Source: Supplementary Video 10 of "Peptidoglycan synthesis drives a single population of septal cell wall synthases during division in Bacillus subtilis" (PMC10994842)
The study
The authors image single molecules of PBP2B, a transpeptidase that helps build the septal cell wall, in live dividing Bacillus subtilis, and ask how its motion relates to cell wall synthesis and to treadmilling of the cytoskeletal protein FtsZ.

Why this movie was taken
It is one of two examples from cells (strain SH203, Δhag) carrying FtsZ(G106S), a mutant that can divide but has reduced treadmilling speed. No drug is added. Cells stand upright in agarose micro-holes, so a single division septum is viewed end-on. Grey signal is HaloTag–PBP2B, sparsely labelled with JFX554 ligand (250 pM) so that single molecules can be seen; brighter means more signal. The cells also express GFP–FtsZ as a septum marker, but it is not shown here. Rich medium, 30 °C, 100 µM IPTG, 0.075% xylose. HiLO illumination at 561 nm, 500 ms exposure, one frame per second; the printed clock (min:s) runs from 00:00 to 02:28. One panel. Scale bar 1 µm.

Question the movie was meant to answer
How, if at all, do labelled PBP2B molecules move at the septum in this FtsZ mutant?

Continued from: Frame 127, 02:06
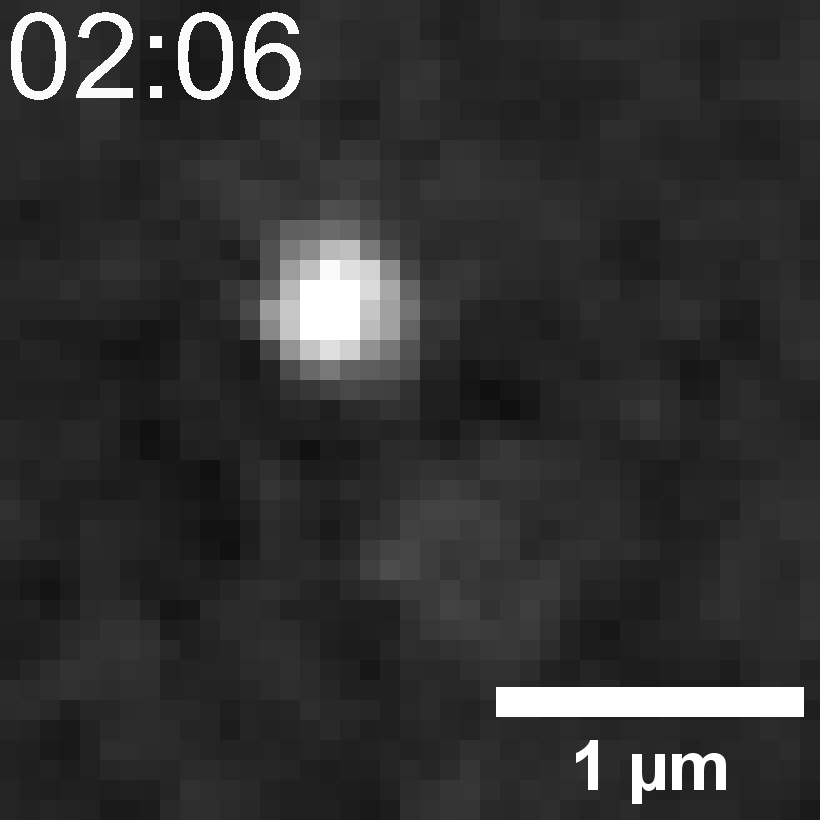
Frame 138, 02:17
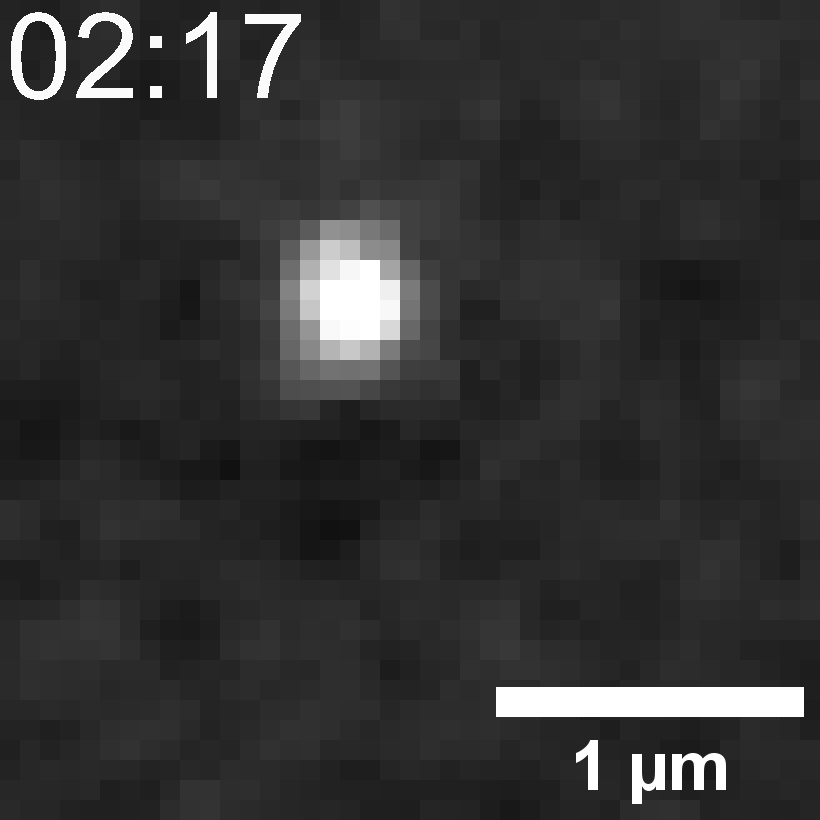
The labelled PBP2B molecule is still held, now for at least 64 s since its capture at 01:13, and resumes its slow travel after a pause of about four seconds. It hardly moves until 02:09, then advances about 50 nm by 02:17, near 6 nm/s. Travel at 20 nm/s would have carried it about 220 nm since 02:06.

The new advance continues forward along the same curve instead of retracing it. Stopping and then continuing the same way suggests that PBP2B kept its place and its direction while paused, as a synthase stalled on its strand or a complex resting on a track might. An indirect link to sluggish FtsZ(G106S) remains possible, and so does intermittent movement of the cell.

The dye has now lasted over ten times longer than the first molecule's signal. That slightly favours release for the first molecule, although bleaching is random and two molecules cannot settle it. The faint patch of 02:06 is gone by 02:08, so nothing suggests that it was bound PBP2B.

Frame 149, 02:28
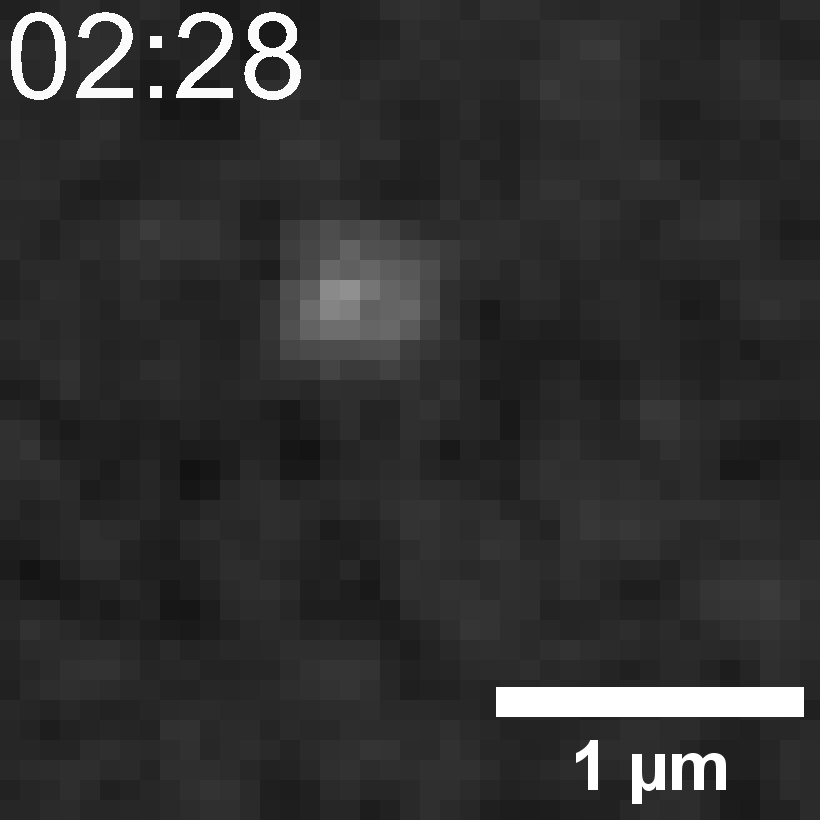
The labelled PBP2B molecule stops travelling and is held in place until at least 02:27, 74 s after its capture, and then most of its signal is lost. From 02:17 its focus jitters by only about 5–10 nm around one spot, with no significant direction. Travel at 20 nm/s would have covered about 200 nm, and the earlier 6–8 nm/s about 60–80 nm, so this is a real pause after a run of nearly 300 nm between 01:32 and 02:17.

By 02:28 only a dim, broader patch remains at the same site. The abrupt loss without prior displacement suggests that the dye bleached or blinked partway through an exposure, although PBP2B release, or loss of one of two dyes, would look similar. The movie ends before this can be settled.

The two captured molecules therefore behaved differently: one sat still for its few visible seconds, and the other alternated holds with slow directed travel. PBP2B can probably still move processively in an FtsZ(G106S) cell. One run cannot show whether wall synthesis or slow treadmilling drives it, and without a reference molecule some drift cannot be excluded.

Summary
FtsZ treadmills beneath the membrane of a *B. subtilis* division site, while PBP2B crosslinks new septal peptidoglycan outside it. In this FtsZ(G106S) cell, one labelled PBP2B molecule was held from 00:00 for about six seconds, showing no clear directed motion before its signal disappeared. The dye probably bleached or PBP2B left; no bound molecule stood out for the next minute, though unlabelled copies could have kept building wall.

By 01:13 a second PBP2B focus appeared and stayed bound for at least 74 s. It stepped about 50 nm, paused from 01:18 to about 01:32, then travelled one way for nearly 300 nm until 02:17 at an average of 6–7 nm/s. The pace varied: roughly 6 to 12 nm/s while moving, with a short pause around 02:05–02:09. It then held still for ten seconds and dimmed abruptly by 02:28. Its path bends gently, as expected along the rim of a septum somewhat under 1 µm wide.

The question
This movie largely answers it for one molecule. Labelled PBP2B moves in this mutant slowly and directionally along the septum, with pauses, and makes no sustained run near 20 nm/s. Localization error cannot explain it, because the scatter is under 10 nm per axis during the run. Cell or stage drift is not fully excluded without a second bound molecule, but the pauses and the curved path make it less likely. In the paper's other FtsZ(G106S) movie, molecules in one cell move in different directions around the ring, which shared drift cannot produce. A molecule in one of its untreated wild-type movies runs at roughly 12–17 nm/s and reverses direction, whereas two molecules in a penicillin G movie mostly stay near one place. The slow run here could therefore be synthesis-driven, but two cells cannot show that the mutation itself slows PBP2B, and FtsZ is not shown.

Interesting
1. The second PBP2B molecule alternates between holding and slow travel in one direction. It could be a synthase that stalls for lack of substrate, or one intermittently linked to sluggish FtsZ. Confidence in the runs and pauses is fairly high, in the cause low. Tracking many molecules with a synthesis inhibitor, and with FtsZ imaged alongside, would test this.

2. PBP2B was captured again only about 140 nm from the first site, and both sites and the later track lie on one gentle arc. This could reflect one molecule with a long dark interval, or two molecules using the same part of the ring. Confidence in either is low. Imaging GFP–FtsZ alongside would locate the ring, and dye-blinking controls would test the dark interval.

3. The bound PBP2B focus brightened by about a third between 01:39 and 01:49 while it was moving, then became dim and broader by 02:28. The complex may have moved into better focus along a slightly tilted ring, and PBP2B may have been loosening at the end, though dye behaviour or a second label could contribute. Confidence is low. Three-dimensional localization and photobleaching-step analysis would help separate these.

